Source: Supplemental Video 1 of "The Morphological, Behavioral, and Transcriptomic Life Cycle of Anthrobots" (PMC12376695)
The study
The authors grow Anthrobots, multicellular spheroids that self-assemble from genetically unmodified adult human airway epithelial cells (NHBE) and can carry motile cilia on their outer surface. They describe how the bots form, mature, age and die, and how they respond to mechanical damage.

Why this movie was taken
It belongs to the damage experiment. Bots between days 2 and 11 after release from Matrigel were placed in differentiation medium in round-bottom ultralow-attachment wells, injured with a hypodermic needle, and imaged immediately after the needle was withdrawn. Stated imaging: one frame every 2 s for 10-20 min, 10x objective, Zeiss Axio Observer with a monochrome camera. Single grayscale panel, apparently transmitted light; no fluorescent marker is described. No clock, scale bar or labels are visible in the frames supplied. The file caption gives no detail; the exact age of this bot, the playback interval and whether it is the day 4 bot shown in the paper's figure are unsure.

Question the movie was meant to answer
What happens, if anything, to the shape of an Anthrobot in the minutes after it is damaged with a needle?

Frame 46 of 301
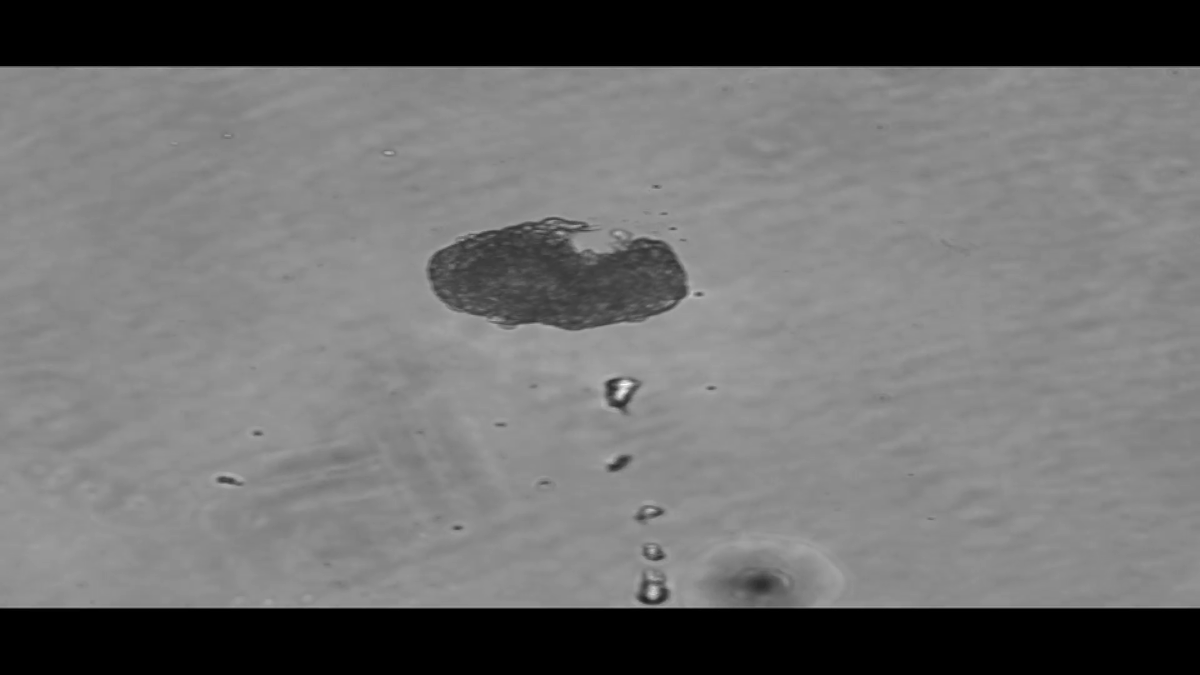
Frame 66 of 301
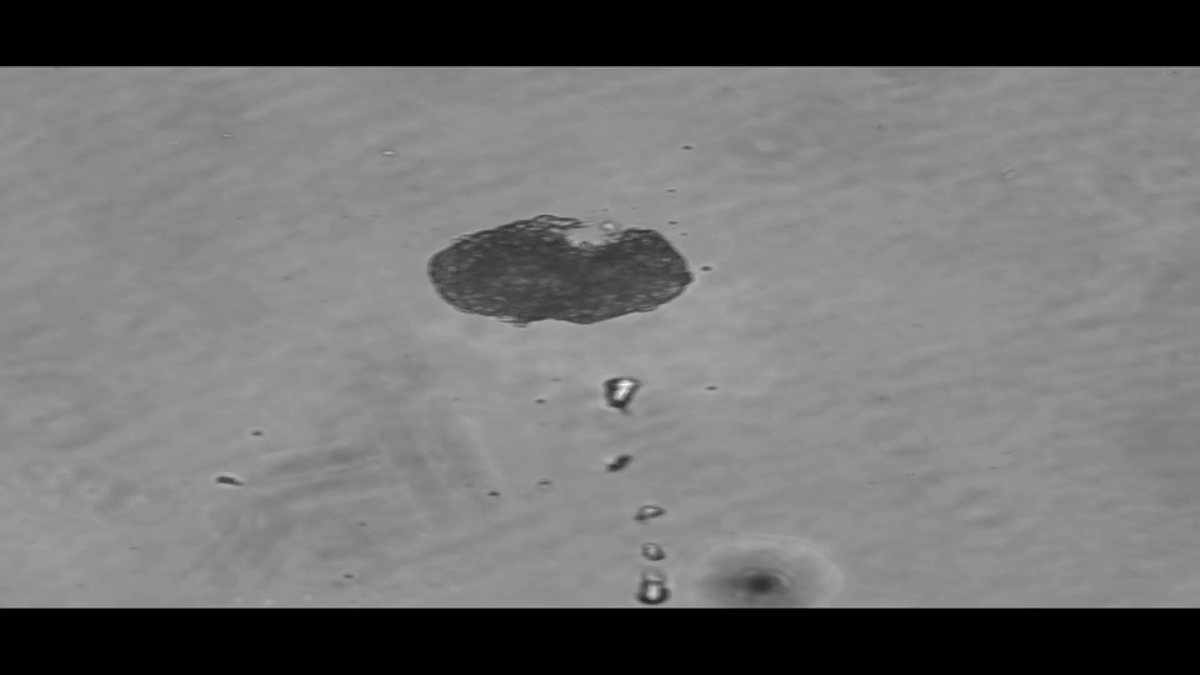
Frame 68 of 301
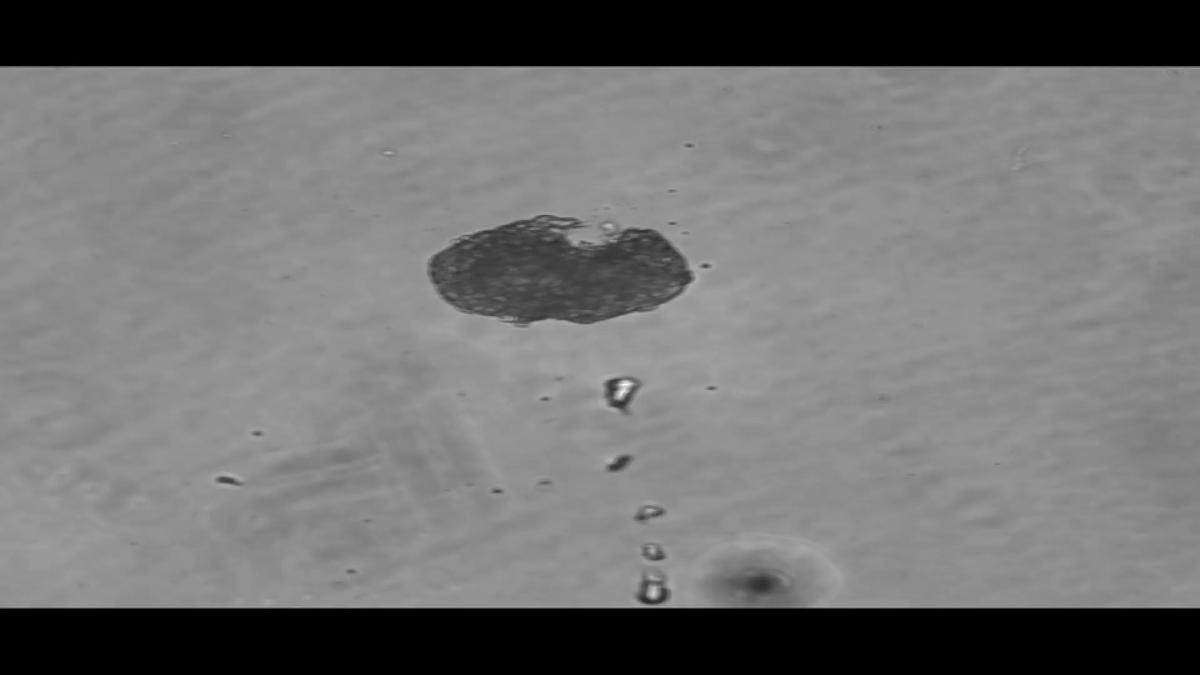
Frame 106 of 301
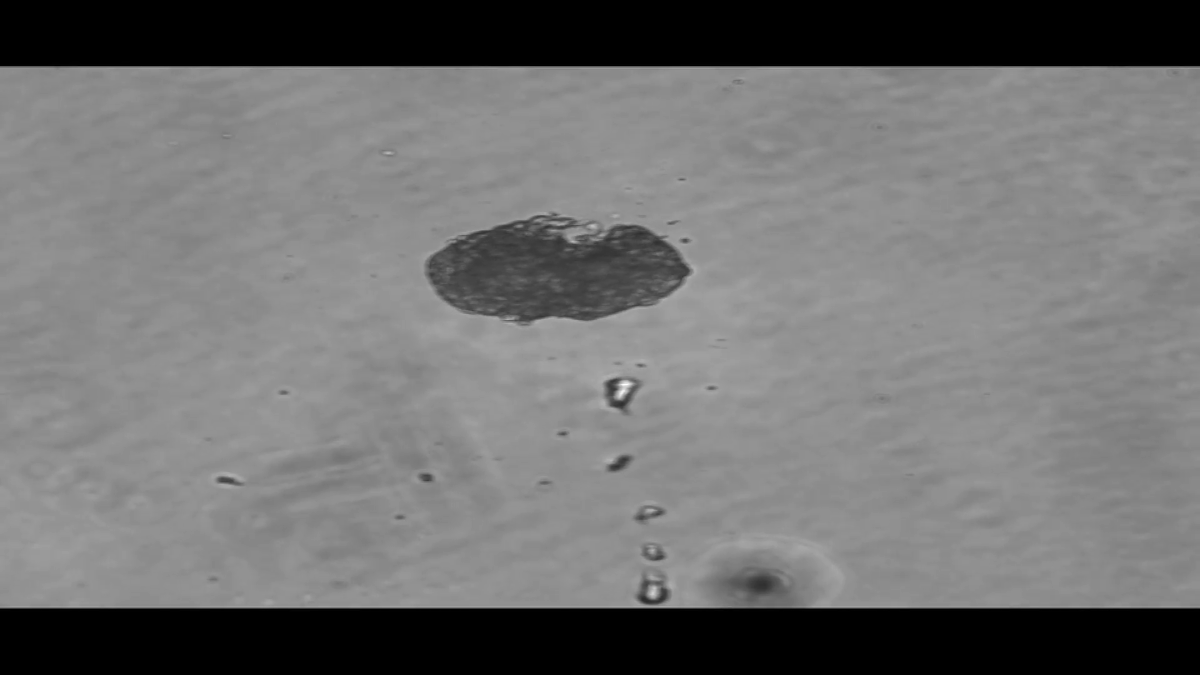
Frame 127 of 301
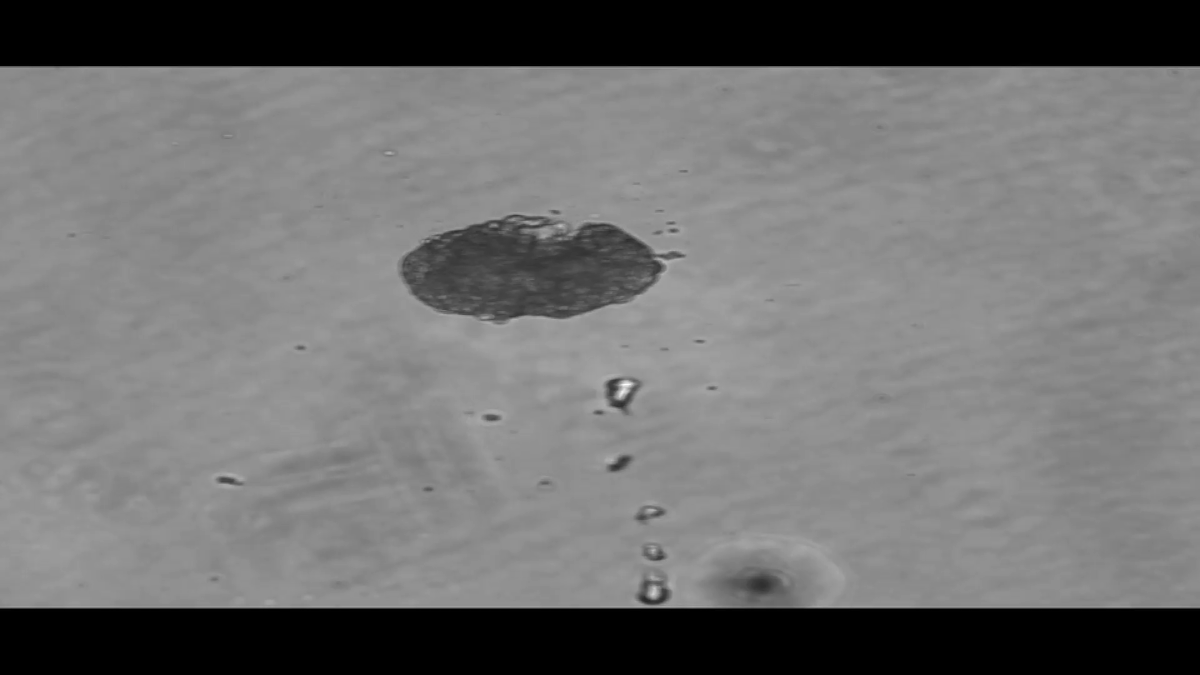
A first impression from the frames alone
A deep open wound becomes a near-oval outline within about ten minutes, mainly by the two lobes folding together. Seen: the C-shaped gap narrows from about frame 66, is nearly bridged by frame 166, and the outline is almost oval at the end. By the earlier note measurements the lips close by about a fifth while body length falls only about 4%, so this is local folding and not general shrinkage. Closure is fastest early and slows to a plateau. Established: cell division is too slow to contribute much. Inference: edge actomyosin contraction, tissue surface tension, readhesion or viscoelastic return could each produce it.

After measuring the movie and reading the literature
Cut Anthrobot folds its wound mostly shut
In the one movie available, a ball of human airway cells cut with a needle bends at its uncut side over about ten minutes so that the two sides of the gap come together; the authors already report and picture this recovery, in the same bot.

What cannot be tested here comes first: there is one bot and one movie, with no inhibitor, fixed control or z-stack, so the cause of closure stays open.

A needle leaves this Anthrobot as a C with a deep gap, which becomes a shallow dent in an oval body. That observation is confirmed. The frames are squashed vertically; making the bot's early spin rigid requires a stretch of about 1.7-1.8, and all lengths were corrected by 1.773.

From frame 46 to the end the notch loses about 70% of its area, while the body loses 2% of its area and under 1% of its greatest diameter. The decline holds at five of five thresholds. The sudden loss of depth at frames 37-46 is largely a focus effect.

Texture tracking shows real folding. Between frames 46 and 126 tissue shortens about 9.5% across the lips and about 1% at the far side, and the lobes turn toward each other by about 7 degrees. The controls behave: a synthetic rigid rotation gives 0.35 degrees, the late plateau 0.2, and the reversed movie gives the opposite sign. Separate registration of each lobe gives larger values, 10-12 degrees, so direction is secure and size is less so. A further 2-8 degrees follows after frame 130. Rolling out of view is unlikely, since far-margin texture keeps its distance from the outline, but a small tilt is possible. The notch base also moves outward, and translucent cells or debris bridge what remains.

The first reader's timing needs care. Notch area slows like an exponential of about 200 s, but the fold angle is nearly steady to frame 126 and levels off near frame 230. In the first 75 s, which would best separate spring-back from active contraction, my estimates range from 3.9 degrees closing to 1.7 degrees opening. I therefore do not claim a delay, and call active versus passive undecided.

The paper already has the finding. Section 2.6 says damaged bots flex and return toward their shape in 10-20 minutes, 16 of 23 fully, and Figure 5D shows this very bot. What I did not find there is the hinge, the strain gradient or the time course. The nearest outside comparison, laser-cut mesenchymal spheroids, gapes wider over the first four minutes; tissue and wounding differ, so the contrast is only a lead.

Verdict: real, reported by the authors, with modest kinematic detail from one bot.

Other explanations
1. Out-of-plane roll hides the gap (the stated refuter). No z-stack, so only indirect tests. Against: far-margin texture keeps its distance to the outline (24.1->23.7 px over 46-126; 23.0->24.4 over 130-300), and shortening is graded along the lip axis. A small tilt is not excluded. About 0.07 as main cause.
2. General shrinkage. Against: area -2.1%, Feret -0.7%, far side shortens only about 1%. About 0.02.
3. Tracking, focus or segmentation artefact. For: the depth jump at 37-46 is largely focal. Against: synthetic, reversed and plateau controls, five thresholds, refocus at 127-128 changes the notch by under 4%. About 0.02 as main cause.
4. Filling from the base by loose cells. For: waist through the notch 127->139 px from 46 to 300; translucent material at the end. A contributor; about 0.1 as main cause.
5. Cause of the folding, passive viscoelastic return: for, saturates in minutes, no further recovery in 48-72 h in the text, one early track closes fastest in the first 20-odd frames. Against: near-linear course over 46-126; another early track shows slight opening. About 0.5.
6. Cause of the folding, flow from needle withdrawal: for, the bot spins about 100 deg over frames 1-37. Against: folding goes on after the spin has largely decayed. About 0.05, counted within the passive half.

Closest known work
Nearest: PMC12376695 (source, opened): same bot, same recovery, 'flex' named. Left as new: only the kinematics (hinge, strain gradient, time course) in one bot. 
PMC4958270 (opened, passages): laser-cut mesenchymal spheroids; similar wound and minutes scale, opposite sign, wound opening from 118 to 197 deg in four minutes (n=14), with form partly restored by 6 h. Different cells and wounding method. 
PMC6994979 (opened, passages): Xenobots automatically close lacerations; SI figure not viewed. 
PMC4309897 (opened, passages): keratinocyte sheets close non-adherent gaps by large-scale actomyosin tension, blocked by blebbistatin; 2D, hours. 
PMC10811512 (opened, passages): first Anthrobot paper; passages found concern repair of neural scratches, not of bots. 
The keratinocyte spheroid paper cited by the source as ref 30 was not found or read.

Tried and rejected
A delay before folding, taken as evidence against spring-back in my first draft: dropped, since derotated tracks of the early frames disagree (-3.9 deg for 1-37, +1.7 deg for 10-37). Hull vertex angle as a folding measure: jumps between lips and rises as the notch becomes shallow. Exponential fits of span and angle: poor. The drop at frames 37-46 as a fast closing step: coincides with defocus. Backward patch registration before about frame 17: failed. A first control script returned nothing, rerun as a check. Ten paper searches used; several returned only unrelated work.

